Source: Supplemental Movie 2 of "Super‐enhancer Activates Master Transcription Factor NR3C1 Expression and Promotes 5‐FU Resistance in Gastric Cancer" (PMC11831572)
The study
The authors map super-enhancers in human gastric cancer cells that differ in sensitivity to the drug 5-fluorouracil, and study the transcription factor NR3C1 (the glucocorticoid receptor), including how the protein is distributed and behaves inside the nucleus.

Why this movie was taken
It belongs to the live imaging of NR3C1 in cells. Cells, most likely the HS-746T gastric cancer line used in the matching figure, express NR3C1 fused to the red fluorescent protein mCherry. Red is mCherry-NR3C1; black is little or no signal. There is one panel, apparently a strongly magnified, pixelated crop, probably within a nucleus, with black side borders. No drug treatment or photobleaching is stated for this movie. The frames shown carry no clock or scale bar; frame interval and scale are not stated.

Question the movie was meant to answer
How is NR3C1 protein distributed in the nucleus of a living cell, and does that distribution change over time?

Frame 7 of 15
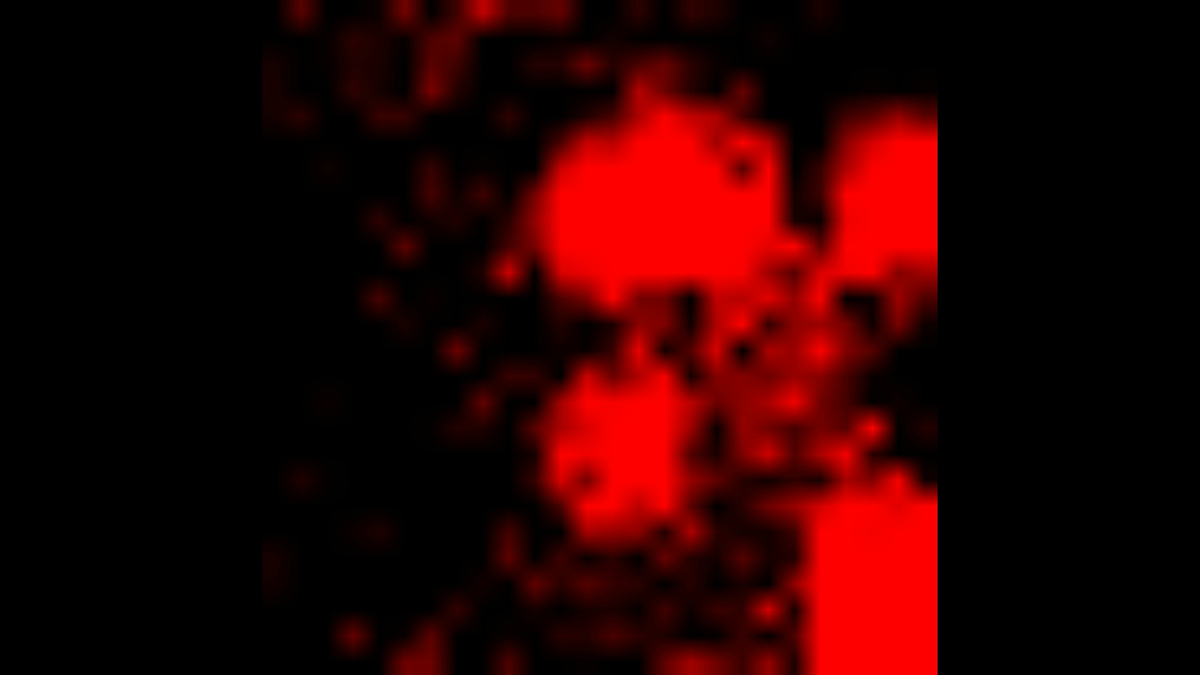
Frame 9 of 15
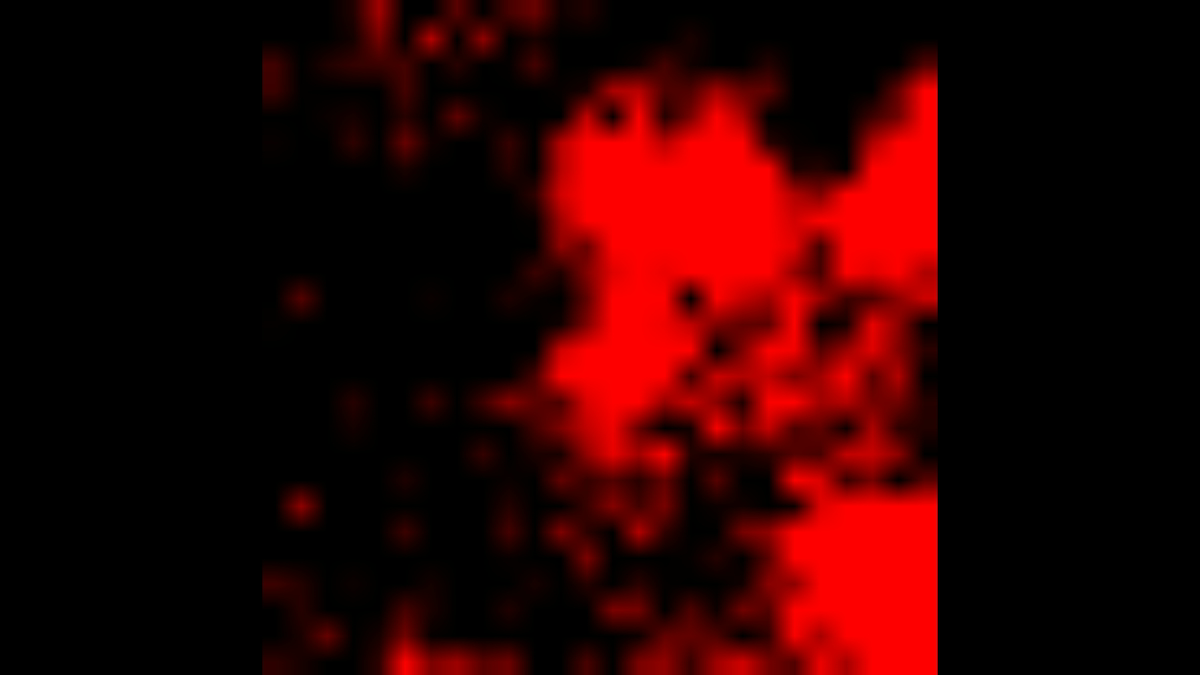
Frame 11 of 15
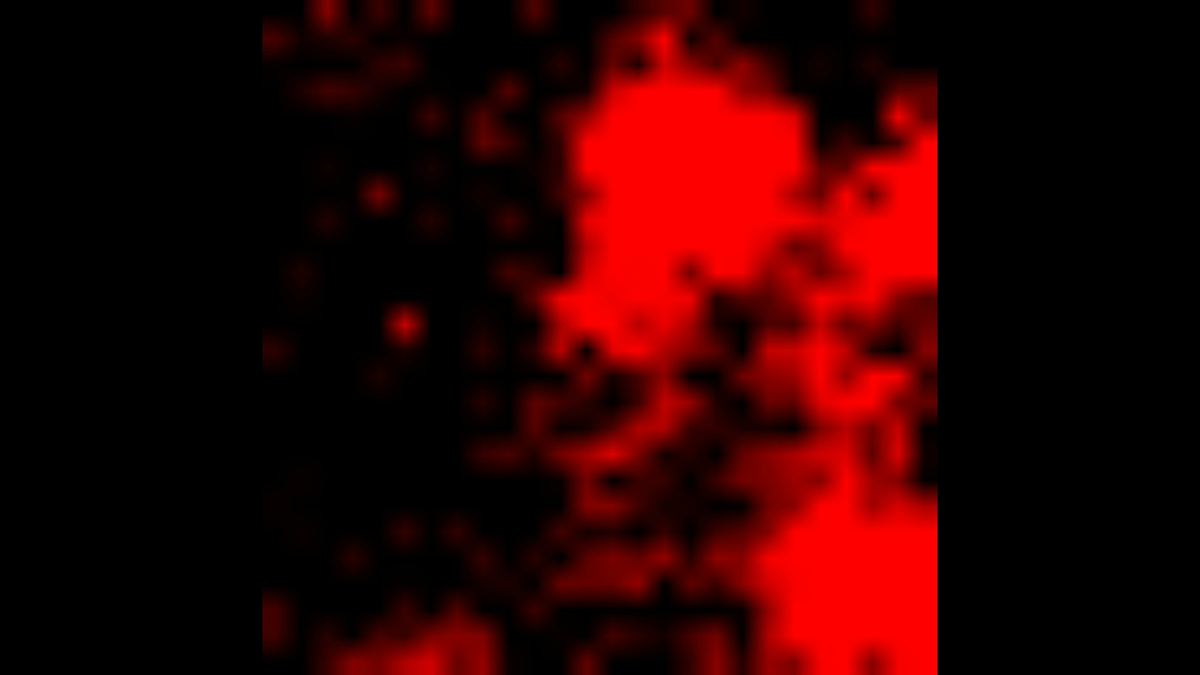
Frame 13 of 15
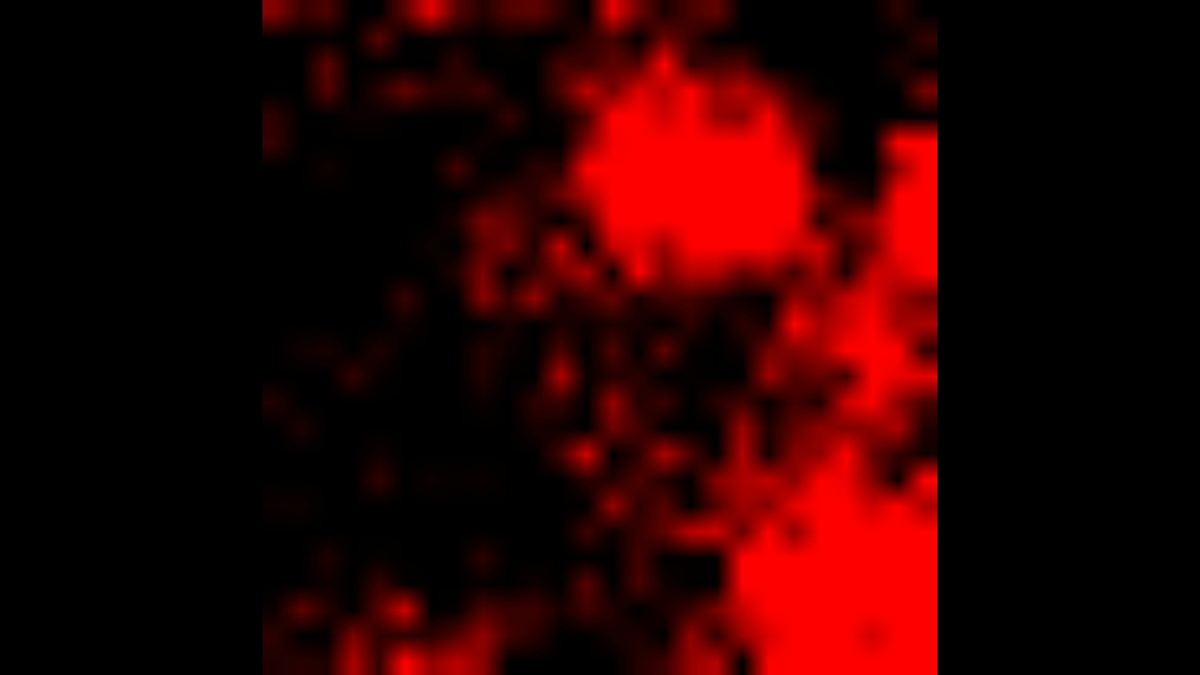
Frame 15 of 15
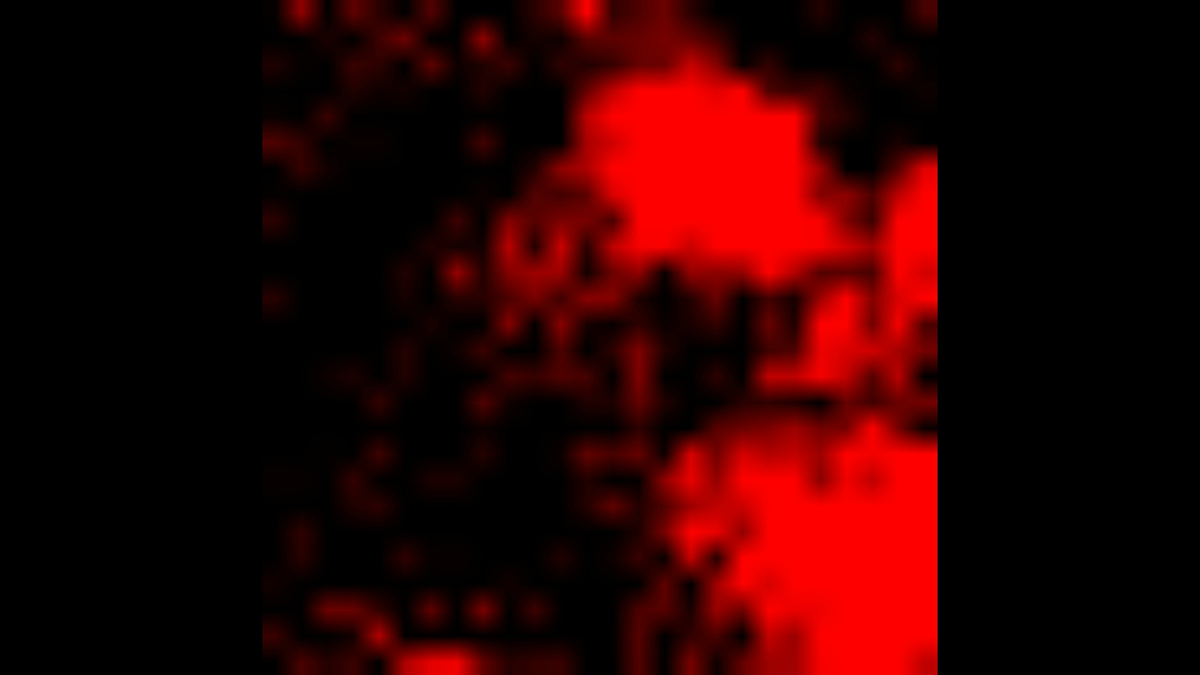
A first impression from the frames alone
The two central NR3C1 domains join, the smaller shortens to a stub, and one body remains. Seen: the domains stay separate through frame 8. A dense mCherry-NR3C1 neck fills the gap at frame 9 and persists in frame 10. The smaller domain is a stub on a wider neck at frame 11, and one body remains in frames 12-15 with no second domain re-forming. Known: liquid-like receptor foci have been reported to fuse in other cells. Inference: the order of contact, neck, shortening and single body is what coalescence predicts, and it lasts longer than the earlier passing links at frames 2 and 6. The case is weakened because the stub disappears in a single step, the final body is no larger than the large domain was before contact, and it later becomes angular and elongated rather than staying round.

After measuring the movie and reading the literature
Receptor droplets touch, but merging is not shown
In one filmed event that the paper already presents as fusion, two bright clusters of the glucocorticoid receptor in a cancer cell nucleus touch and one is left, but the survivor is not larger than before, so the movie does not prove that they merged.

Transfer of receptor from one domain to the other was not tested and cannot be with this single-plane, saturated movie. The test that could be run, growth of the survivor, came out against full merging.

The glucocorticoid receptor gathers into bright domains in these nuclei. In one event, the sequence the first reader described is real. A gap separates a large and a small domain until frame 8, apart from a partial link in frames 2-3. In frame 9 it fills, its minimum rising from 119 to 233 grey levels. The joined body shortens over frames 9-11 and one compact body is left from frame 12.

If the small domain had joined the large one, the survivor should be larger. It measures 30.3k px before and 30.2k after, against 35.2k expected if volumes add. None of four final frames reaches the expectation at any of four thresholds, though at the strictest the gap is only 1.2 SD. When the final domain was enlarged artificially by the expected amount, the method recovered it. A dim streak lies near the old site in frame 12.

Several measurements weaken this. Frame 1, before contact, was as large as the expected gain. Signal around the pair was already falling before contact, so its later fall is not specific. The survivor's shift away from its partner is no greater than its earlier movement. Combined area was still about 42k and 41k in frames 9 and 11. A single slice could miss added volume.

In the companion movie, 1 of 1 opened, two domains join and their summed area stays between 41.6k and 60.2k px against 49.4k at the start, so that event fits fusion better. The same movie also shows a bridge breaking and a group splitting.

I therefore put dispersal or defocus after contact at about 45%, full coalescence at 35%, overlap at different depths at 15%, and transfer to the lower-right body at 5%. Contact and retraction are seen; the cause is inferred.

The event is not new. The paper says the droplets 'fused dynamically', and its Fig 4E inset shows this field at 1, 3, 5 and 6 s, by eye frames 8, 10, 12 and 13. Fig S7B, titled droplet fusion, could not be displayed. Fusion of receptor foci was already reported in U2OS cells, five events in 48 sequences. What is left is a caution about one published example. An unsaturated z-stack with one partner bleached would settle it.

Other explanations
1. Full coalescence, the authors' reading: about 35%. For: persistent neck, ordered shortening, no re-separation in frames 12-15, area kept after joining in s002, and GR foci fuse in U2OS cells. Against: no gain in area, and no lasting rounding (eccentricity 0.55, 0.70, 0.55, 0.72 in frames 12-15). The survivor's centre moves up (y 221 to 177) rather than towards the pair's centre (about 284), but this is weak, since it had moved about 65 px in x before contact.
2. Domains at different depths, overlapping in projection: about 15%. For: single plane; domains do not move as one rigid shift. Against: dense signal fills the gap for about three frames.
3. Material goes to the lower-right body: about 5%. For: its box mean rises 129 to 183 (frames 8 to 15) while the whole-field signal is 36-40 million. Against: much of the rise comes after the small domain has gone, and the body is cut by the frame edge.
Bleaching does not explain it: the field total is steady in frames 8-15, although it drops from 41 to 36 million between frames 3 and 4, which may be a focus change (inference).

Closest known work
PMC11831572 (source, opened): the same event, presented as fusion.
PMC7268505 (opened), nearest independent paper: GFP-GR foci in dexamethasone-treated U2OS cells, five fusion events detected in 48 time-lapse sequences, 0.331 s frames; fused foci persist and move as one entity. Same receptor and kind of event; differs in cell type, hormone and smaller foci.
PMC9351496 (opened): progesterone receptor condensates merge, with growth limited by molecules escaping; different receptor and scale.
PMC7946874 (opened): Hes repressor puncta in Ciona, fusion limited by DNA binding.
PMC10145926 (review, opened): says GR condensates coalesce.
Left as new: only the caution that area conservation fails in this one published example.

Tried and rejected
Rigid drift: phase correlation was dominated by borders and is not used; brute-force matching gives shifts of 24-64 px after frame 8, but the upper-right domain does not follow the large one.
Loss of box signal as evidence of lost material: dropped, because it was falling before contact.
Centroid shift as strong evidence: downgraded, because the domain moved as much before contact.
Pooled intensity within domains: rejected because of saturation.
s002 as the only control: its area is noisy (41.6k-60.2k), so a synthetic enlargement control was added.
Widening the baseline to frames 1-8 does not rescue a gain: 0 of 4 final frames reach expectation at any threshold.
Native pixel pitch: estimates unstable.

